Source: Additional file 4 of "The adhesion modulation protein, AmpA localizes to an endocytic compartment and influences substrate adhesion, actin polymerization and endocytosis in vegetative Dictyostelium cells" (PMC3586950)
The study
The authors compare growing Dictyostelium discoideum amoebae that are wild type, lack the ampA gene, or overexpress AmpA, and test what AmpA does in migration, substrate adhesion, actin and endocytosis.

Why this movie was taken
It shows the AmpA-overexpressing strain in a folic acid chemotaxis test on top of agar; companion movies show wild type and knockout. Cells were spotted on a very thin layer of 1% agar, 1 mm from a drop of 0.5 mM folic acid, and imaged from underneath with a 40x objective, starting 4 h after the cells were added. Single greyscale panel; no fluorescent marker is mentioned, and it looks like transmitted light. The methods give one image every 10 s for 5 min, which fits the 31 frames; no clock is printed. Scale bar 20 µm. The direction of the folic acid source is not marked in the frames.

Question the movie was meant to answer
How do cells with excess AmpA move and change shape on top of agar near a folic acid source?

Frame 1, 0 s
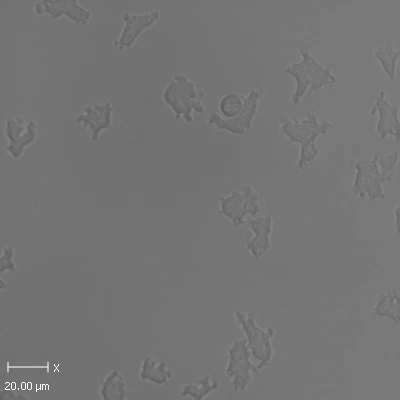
These are growing Dictyostelium amoebae, which hunt bacteria by sensing folate that the bacteria release. In work on this species, folate receptors act through a G protein containing Gα4 to bias where Arp2/3-driven actin pushes out pseudopods, while myosin II contracts the rear and sides. To crawl, a cell must also grip and release its surface, and AmpA, a secreted protein, influences that adhesion. This strain makes too much of it, so the movie tests how excess AmpA affects protrusion, grip and travel on soft agar near a folate source.

At the start the cells are mostly separate or touching in pairs, with no streams, as expected of the growth phase. Most are about 15–25 µm across, flattened and ragged, with several blunt lobes or short, narrow projections on different sides. Protrusive activity therefore seems spread among competing sites, though some projections could be retracting or still-attached remnants. A few cells are more elongated, but neither they nor the group point in one obvious shared direction, and a still cannot show who is moving. One smooth, round cell, about 11 µm wide, sits in the hollow of a crescent-shaped neighbour; it is probably weakly attached, or possibly rounded for division, and engulfment cannot be inferred from contact alone.

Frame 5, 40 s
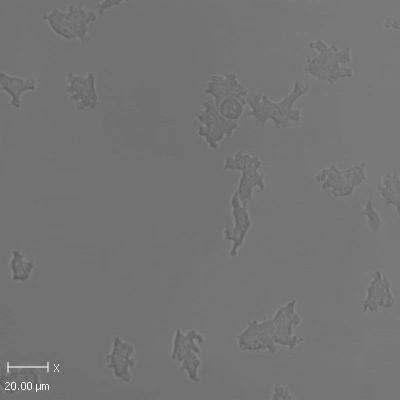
The amoebae are crawling quickly while continually rebuilding their fronts. Several travel about 15–20 µm in 40 s, over 20 µm/min if the stated 10 s interval holds, which is fast for growing Dictyostelium. Lobes appear and vanish between neighbouring frames. One large cell leaves its small partner, becomes a smooth bar by 30 s and is lobed again at 40 s. Actin-driven protrusion is probably moving between competing sites while myosin II retracts the losers. Bodies follow without long trailing tails, so grip is evidently released quickly. Cells lacking AmpA grip more strongly in other work (PMC9197732), so excess AmpA may loosen grip, but this movie alone cannot show it.

Many cells move roughly the same way, but others go across or against them, so guidance by folate is unproven. The central pair merge outlines, then stretch apart, still touching. Near the bottom, two separate small cells crawl together at 20 s and share one outline by 40 s, a contact or overlap that hides the border between them. The round cell stays put as its crescent neighbour crawls around it and another arrives, which weakens my suggestion of loose attachment and gives no evidence of engulfment.

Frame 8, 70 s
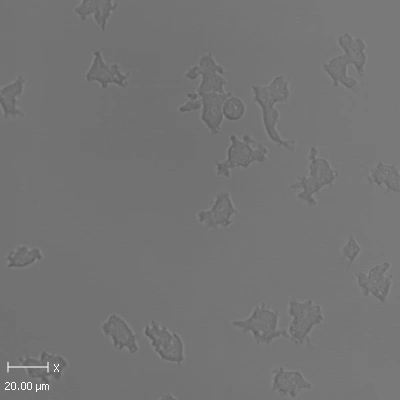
The amoebae keep crawling fast while turning over their protrusions, and contact does not hold them together. The central pair parts by 50 s, and its lower member, drawn out to about 30 µm, shortens into a compact lobed body within 10 s. That recoil probably reflects myosin II contraction after adhesion was released. A lower pair also separates by 60 s, whereas the two small cells that met near the bottom still share one outline. Several cells advance about 9–14 µm in 30 s, but their courses now diverge: some keep the earlier common direction, others go sideways, and the small cell travels farthest, about 20 µm, against it. Folate guidance remains unproven.

Competing fronts seem to pull some bodies apart: the cell at upper right becomes a C shape. Another compacts, then stretches to nearly 40 µm with a narrow process, qualifying my remark about no long tails, although its spread tip could be a second front. The round cell barely moves as its neighbours slide to one side, exposing more of its margin, which argues against engulfment. A boundary still divides those neighbours at 70 s, giving no sign of fusion.

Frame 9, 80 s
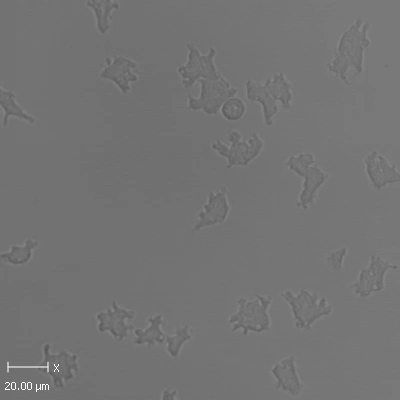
The amoebae withdraw protrusions as readily as they extend them, so contraction now shapes the bodies as much as new fronts do. In one interval the most stretched cell pulls its narrow process in by about 12 µm and splays two lobes at the opposite end; the process was therefore a rear or losing front, probably drawn in by myosin II after its grip failed. The C-shaped cell closes up and pushes about 7 µm from one end, as if one front had won.

The long body near the bottom opens into two small lobed cells that still touch. Two separate cells of similar size had crawled together there and merged outlines by 40 s, so these are most simply the same two cells parting again; division or tearing need not be invoked. Their shared smooth outline hid a border that evidently persisted.

Courses diverge: some cells follow the earlier drift, others go sideways, and the small one travels about 7 µm against it, keeping folate guidance unproven. Such steps imply bursts near 45 µm/min, so the 10 s interval deserves caution. The round cell stays put, its margin still more exposed.

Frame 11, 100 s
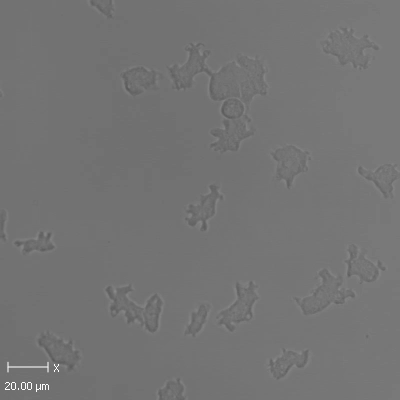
The amoebae form and break contacts within seconds, so touching neither anchors a cell nor sets its course. Above the round cell, one neighbour pulls away until only a narrow strand bridges the pair, probably a retraction remnant, while its partner meets an oncoming cell. They flatten together with a boundary still visible, so they have not evidently fused. The partner's free edge turns smooth, perhaps as actin protrusion falls and cortical tension rises there. The round cell stays put as another amoeba reaches its far side.

The two small cells near the bottom separate fully by 90 s, each about the size it was before they met, and lie about 20 µm apart. At 100 s one touches the next cell on its side while the other crawls on alone. Contact therefore left both intact and motile.

The small cell, still moving against most others, meets a larger one at 90 s, and its outline is lost at 100 s. Overlap or close apposition is likeliest; engulfment or fusion is unproven. Elsewhere, the upper-right cell spreads projections around its margin with little net travel, as if no front dominates.

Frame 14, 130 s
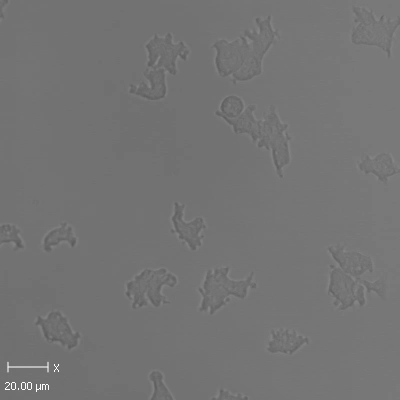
The amoebae keep moving while swapping partners, so contact behaves as a passing collision. The strand between the round cell's upper neighbours and their companion is gone by 120 s, and that companion is already pressed against another cell. The two upper neighbours advance together behind a row of short projections, probably actin-driven, and have left the round cell by 120 s. It has barely moved and now touches only the amoeba beneath it, which a long, narrow cell has come to meet. This argues further against engulfment.

The two small cells that parted near the bottom do not rejoin. Each presses instead against a different neighbour: one has lain against the cell beside it since 100 s, and the other reaches a larger cell at 120 s. By 130 s both new pairs show nearly single outlines, so a smooth shared margin here is a sign of close contact or overlap, with fusion not shown.

The upper-right cell, which had stalled, travels about 16 µm in 30 s with a smoother trailing edge, as if one front now dominates and myosin II tightens the rear. The mid-field cell moves about 12 µm roughly against it, so folate guidance remains unproven.

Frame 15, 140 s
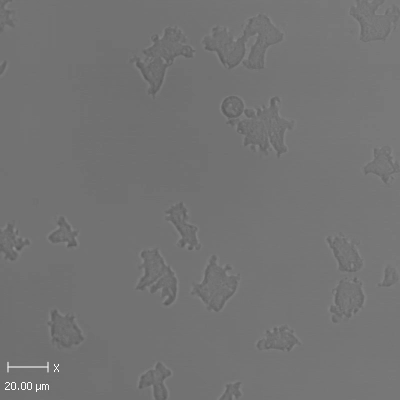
The amoebae divide their bodies from their neighbours again, and a small cell reappears from beneath or above a larger one. The right-hand group comes apart within 10 s. Two large cells that overlapped now have a gap between them, and a spread, fan-shaped process joined to the lower one by a narrow neck becomes a separate body about 8–10 µm across. A pale cell of the same size vanished against one of these large cells at 90–100 s, so this is most simply that cell emerging on the far side after an overlap of about 40 s. Without a label, a fragment torn off by opposed traction cannot be strictly excluded.

Elsewhere retraction dominates. The companion below the round cell draws in its tail by about 10 µm. A lower body, where a small cell came to lie against a larger one at 120 s, pulls in a side arm and becomes compact, probably through myosin II contraction, with no border visible between the two. Beside it, a lobed mass now shows a boundary between the two cells that met there at 100 s. The upper pair opens a gap but stays joined at one end. The round cell has still not moved.

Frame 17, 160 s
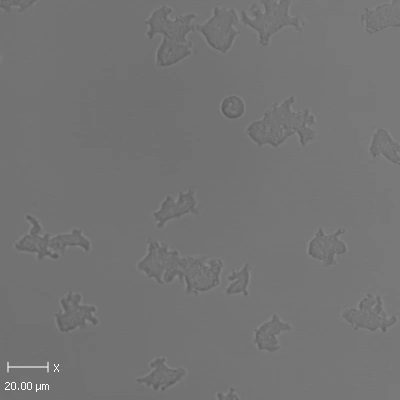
The amoebae keep exchanging neighbours, and the round cell is now entirely free. Its companions let go between 150 and 160 s, leaving it smooth and unmoved. Having been passed by several cells without being taken in, it was evidently not being engulfed; it may be a quiescent, dying or mitotic cell.

The upper pair stays joined by a narrow bridge at 150 s, then parts, and one member touches the cells it was approaching. Two cells near the left edge converge and meet, one bearing a slender, curved process about 10 µm long.

The compact body below mid-field shows a border at 150 s and frees a small lobed cell by 160 s, while the larger cell presses against the neighbouring pair. A small cell had entered this contact from the opposite side at 120 s, so it has probably crossed beneath or over the larger one and left it without fusing.

The small cell at the right crawls out of the field. The two large cells it left behind move apart, so no shared folate guidance is evident there.

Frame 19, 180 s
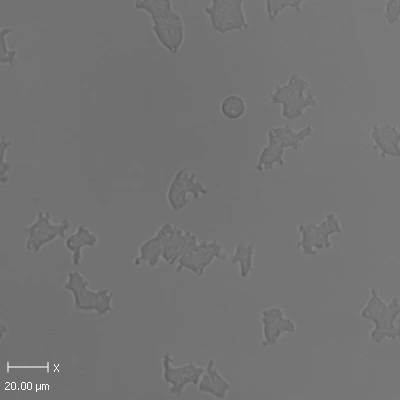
The amoebae now travel more coherently even as their fronts keep changing. Most shift about 5–11 µm in 20 s, and nearly all in the same general direction; because the round cell stays fixed, this is crawling rather than stage drift. It would fit folate guidance, but the source is unmarked and a few cells still move across the trend.

Contacts again yield to traction. The overlapping pair beside the round cell pulls apart by 180 s. The crowded group below mid-field resolves into three bodies with two clear boundaries, supporting apposition over fusion. Near the bottom, a newcomer crawls in and meets another cell.

Fronts are remade within 10 s. Near the left edge, the slender curved process is gone by 170 s, and its owner then separates from a neighbour that now trails a stalk about 8 µm long. The cell below swaps a single broad lobe for projections at both ends. The pair at the top advances in tandem, its rear member tapering smoothly, probably as myosin II contracts the tail.

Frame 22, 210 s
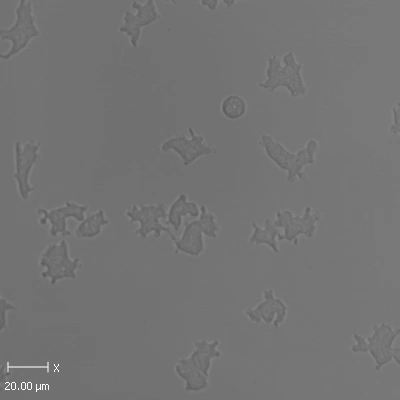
The amoebae keep their general course although their outlines are rebuilt every 10 s, so persistent travel does not require a stable front. The mid-field cell goes from crescent to bar to a wide body with a tapered rear, yet advances about 20 µm in 30 s; a cell at lower left covers a similar distance while sprouting short projections around its margin. Direction may therefore be set by a bias among many short-lived actin protrusions, as folate could impose. The amoeba at lower right moves against the trend, and another to the right of mid-field repeatedly changes shape with little net progress.

Contacts remain transient. The bottom pair briefly shares an outline at 190 s, then regains a boundary, again favouring apposition over fusion. The crowded group opens gaps, leaving a narrow process between two members, probably a retraction remnant. To its right, a small cell and a larger one crawl toward each other and meet. The round cell remains fixed.

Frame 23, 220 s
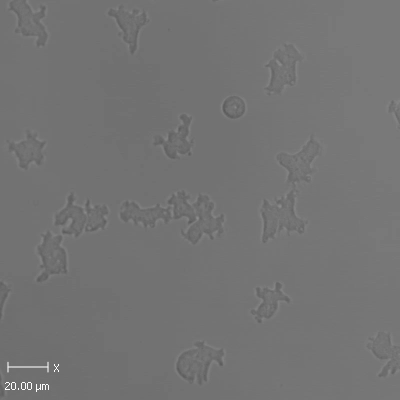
The amoebae now mainly withdraw losing ends, so release and contraction drive much of the shape change. The long cell near the left edge pulls its rear in by about 14 µm in one interval, while its front gains only about 6 µm, and becomes a compact star with points all round. Myosin II probably drew in a tail whose grip had failed, and actin protrusion is no longer focused at one end. The V-shaped cell right of mid-field likewise loses one arm and extends the other.

In the crowded group, the narrow process between two members is gone, supporting a retraction remnant. Its likely owner has become a bar about 25 µm long with short projections along one side, still touching its neighbour.

The two cells at left press together with a boundary between them, as does the pair that recently met at right. The bottom pair rounds into one smooth margin on one side, with lines inside that fit overlap or folds, not proof of fusion. The round cell stays put.

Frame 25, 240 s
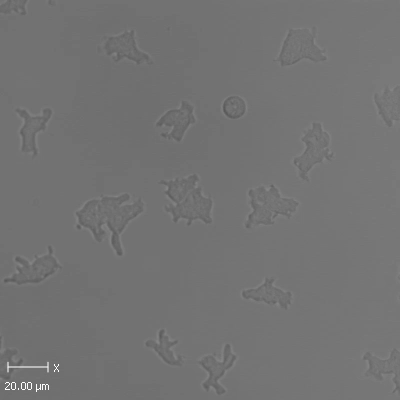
The amoebae again swap partners faster than they settle into a shape. The bar-like cell leaves the crowded group by 230 s and meets the left pair coming the other way; by 240 s they form a three-cell cluster with a boundary still visible inside and a stalk about 12 µm long, probably a rear still gripping or yet to contract.

The bottom pair narrows to a bridge, then draws apart into two slender, branched cells. Their smooth shared outline was therefore close contact or overlap, without lasting fusion. The two cells left in the crowded group do the reverse, losing the gap between them and spreading as one sheet with a faint internal line; overlap is likeliest, but fusion cannot be excluded.

The star-shaped cell at left becomes a smooth bar, then forks into two leading lobes while advancing about 10 µm, as if actin protrusion refocused at one end and then split. Most cells keep the common course, but the upper-left and lower-right cells move against it. The round cell stays fixed.

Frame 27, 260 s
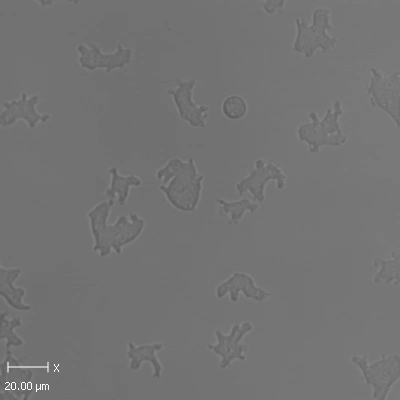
The amoebae come apart along the same boundaries that showed while they were pressed together, which again favours apposition over fusion. The three-cell cluster at left opens into a curved, partitioned body and a compact cell by 250 s. By 260 s a small star-shaped amoeba has left that body, while the rest press into a U. Right of centre, the small and the large cell that met at 210 s look like one mass at 250 s, then resolve again into a large and a small cell, still just touching.

The bottom pair, already drawn apart, is still linked at 250 s by a thread about 15 µm long, probably a membrane tether; it is gone by 260 s as they crawl off in different directions.

The central pair moves forward with short projections in front and a smooth, rounded rear, probably held tense by myosin II. The cell beside the round one turns from hooked to ruffled to bar-like while advancing about 8 µm. The upper-left and some lower cells move sideways, so folate guidance remains unproven. The round cell stays fixed.

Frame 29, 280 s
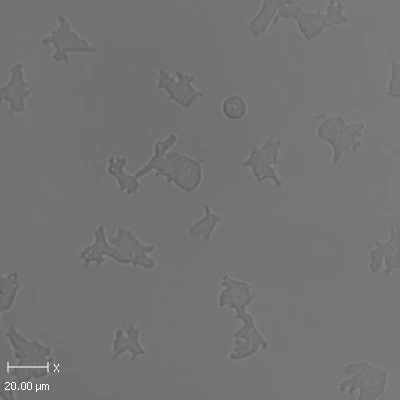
The amoebae keep parting and meeting while each redirects its own protrusions, so one cell's front does not dictate its partner's course. In the central pair, the smaller member opens into a forked body by 270 s, then stretches to about 25 µm, with one arm forward and a narrow process touching the star-shaped neighbour. Two fronts may be pulling oppositely, though the process could be a rear still gripping. Its broad partner stays compact and smooth-edged, probably under cortical tension.

The U-shaped body resolves into a star-shaped cell and a larger one, joined by a narrow strip, which favours two apposed cells. The pair right of centre parts fully: the small cell crawls about 17 µm away in 20 s while the large one goes roughly the opposite way, so the fastest movers need not follow the common course. Two cells near the bottom meet at a thin neck by 280 s. The upper-left cell advances about 20 µm, branching as it goes. The round cell stays fixed.

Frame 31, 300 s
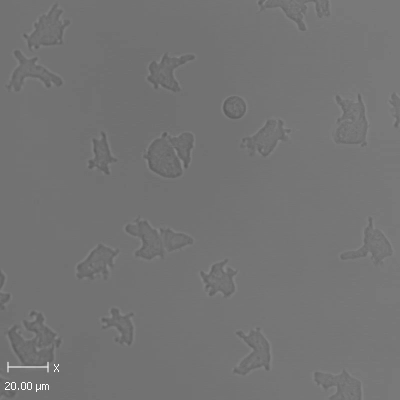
The amoebae end as they began, fast and lightly attached, with contacts broken by each cell's own traction. In the central pair, the smaller member pulls its process off the star-shaped neighbour by 290 s, arcs around its broad partner and lies compact on the far side by 300 s. The process was therefore a losing end, probably drawn in by myosin II, while the other arm became the front. A clear gap along their border favours two apposed cells.

The star-shaped cell lower at left stretches a tail against its larger companion, then releases it and compacts; that companion is met at once by a small cell arriving about 14 µm from the other side. The bottom pair's neck parts by 290 s and the two crawl oppositely.

The round cell has neither moved nor furrowed in 5 min, so division is unsupported, though not excluded. Most cells keep the common drift, but without a marked source or control, neither folate guidance nor an AmpA effect can be established here.

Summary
Crawling Dictyostelium amoebae extend fronts by actin polymerization, grip the substrate, then release and contract their rear, largely through myosin II. That machinery is known from other work; here only its effects on shape and movement are visible. From 0 s the cells carry several competing lobes. Isolated cells move at about 25 µm/min between frames and cover about 15 µm net in 40 s, if frames are 10 s apart. Losing ends retract within one interval, by about 12 µm at 80 s and 14 µm at 220 s, so adhesions evidently release readily. The shared course is weakest at 30–60 s and clearest at 150–180 s, when nearly all steps go the same general way although outlines are still rebuilt, which suggests a bias among short-lived protrusions. Cells repeatedly meet, flatten together and part. Two small cells near the bottom meet at 20 s, share one outline by 40 s and part at 80–90 s at their original sizes. A small pale cell is lost against a larger one at 90–100 s, and a body of the same size emerges at 140 s. These partings favour contact or overlap over lasting fusion. One round cell stays within about 1.5 µm throughout, showing that the others' shared movement is not stage drift.

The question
Partly answered. On agar, these AmpA-overexpressing amoebae move fast, remain flat and mostly ragged, form several fronts at once and switch between them within 10 s; the 0–40, 80 and 190–240 s frames show this best. Long tails and threads form but usually retract or break within tens of seconds (220, 250–260 and 290 s). Most cells drift the same general way, but some move across or against it, including cells at 70, 210 and 280 s. Because the source is unmarked, chemotaxis to folic acid is not established. In the companion movies, if taken at the same interval, wild-type cells cover only about 7 µm in 40 s and knockout cells mostly shift less than 10 µm in nearly 5 min while still changing shape. Faster travel with excess AmpA fits that comparison, and fits other work in which cells lacking AmpA adhere more strongly (PMC9197732). It rests on one field per strain, and adhesion itself was not measured.

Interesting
1. Contact may reshape cells. Some partners become smooth and compact (100 and 300 s), and a pair advances in tandem (180 s). Contact could suppress local protrusion or redirect it. Confidence is low to moderate. Track F-actin and myosin II reporters in colliding and isolated cells.

2. Small cells seem to slip under or over larger ones: one is hidden from about 100 to 130 s and reappears at 140 s, and another meets a larger cell on one side at 120 s and leaves from the other by 160 s. Apparent splitting is therefore mostly cells uncovering each other, and no tearing or division needs to be assumed. Confidence is moderate, because outlines vanish during overlap. Mix cells carrying different fluorescent labels, add a nuclear marker and take z-stacks.

3. The round cell neither crawls, furrows nor is engulfed for 5 min, even as neighbours press against it. It could be mitotic, dying or quiescent. I am confident that it stays still, but not of the cause. Use histone and tubulin reporters, a viability dye and longer imaging.

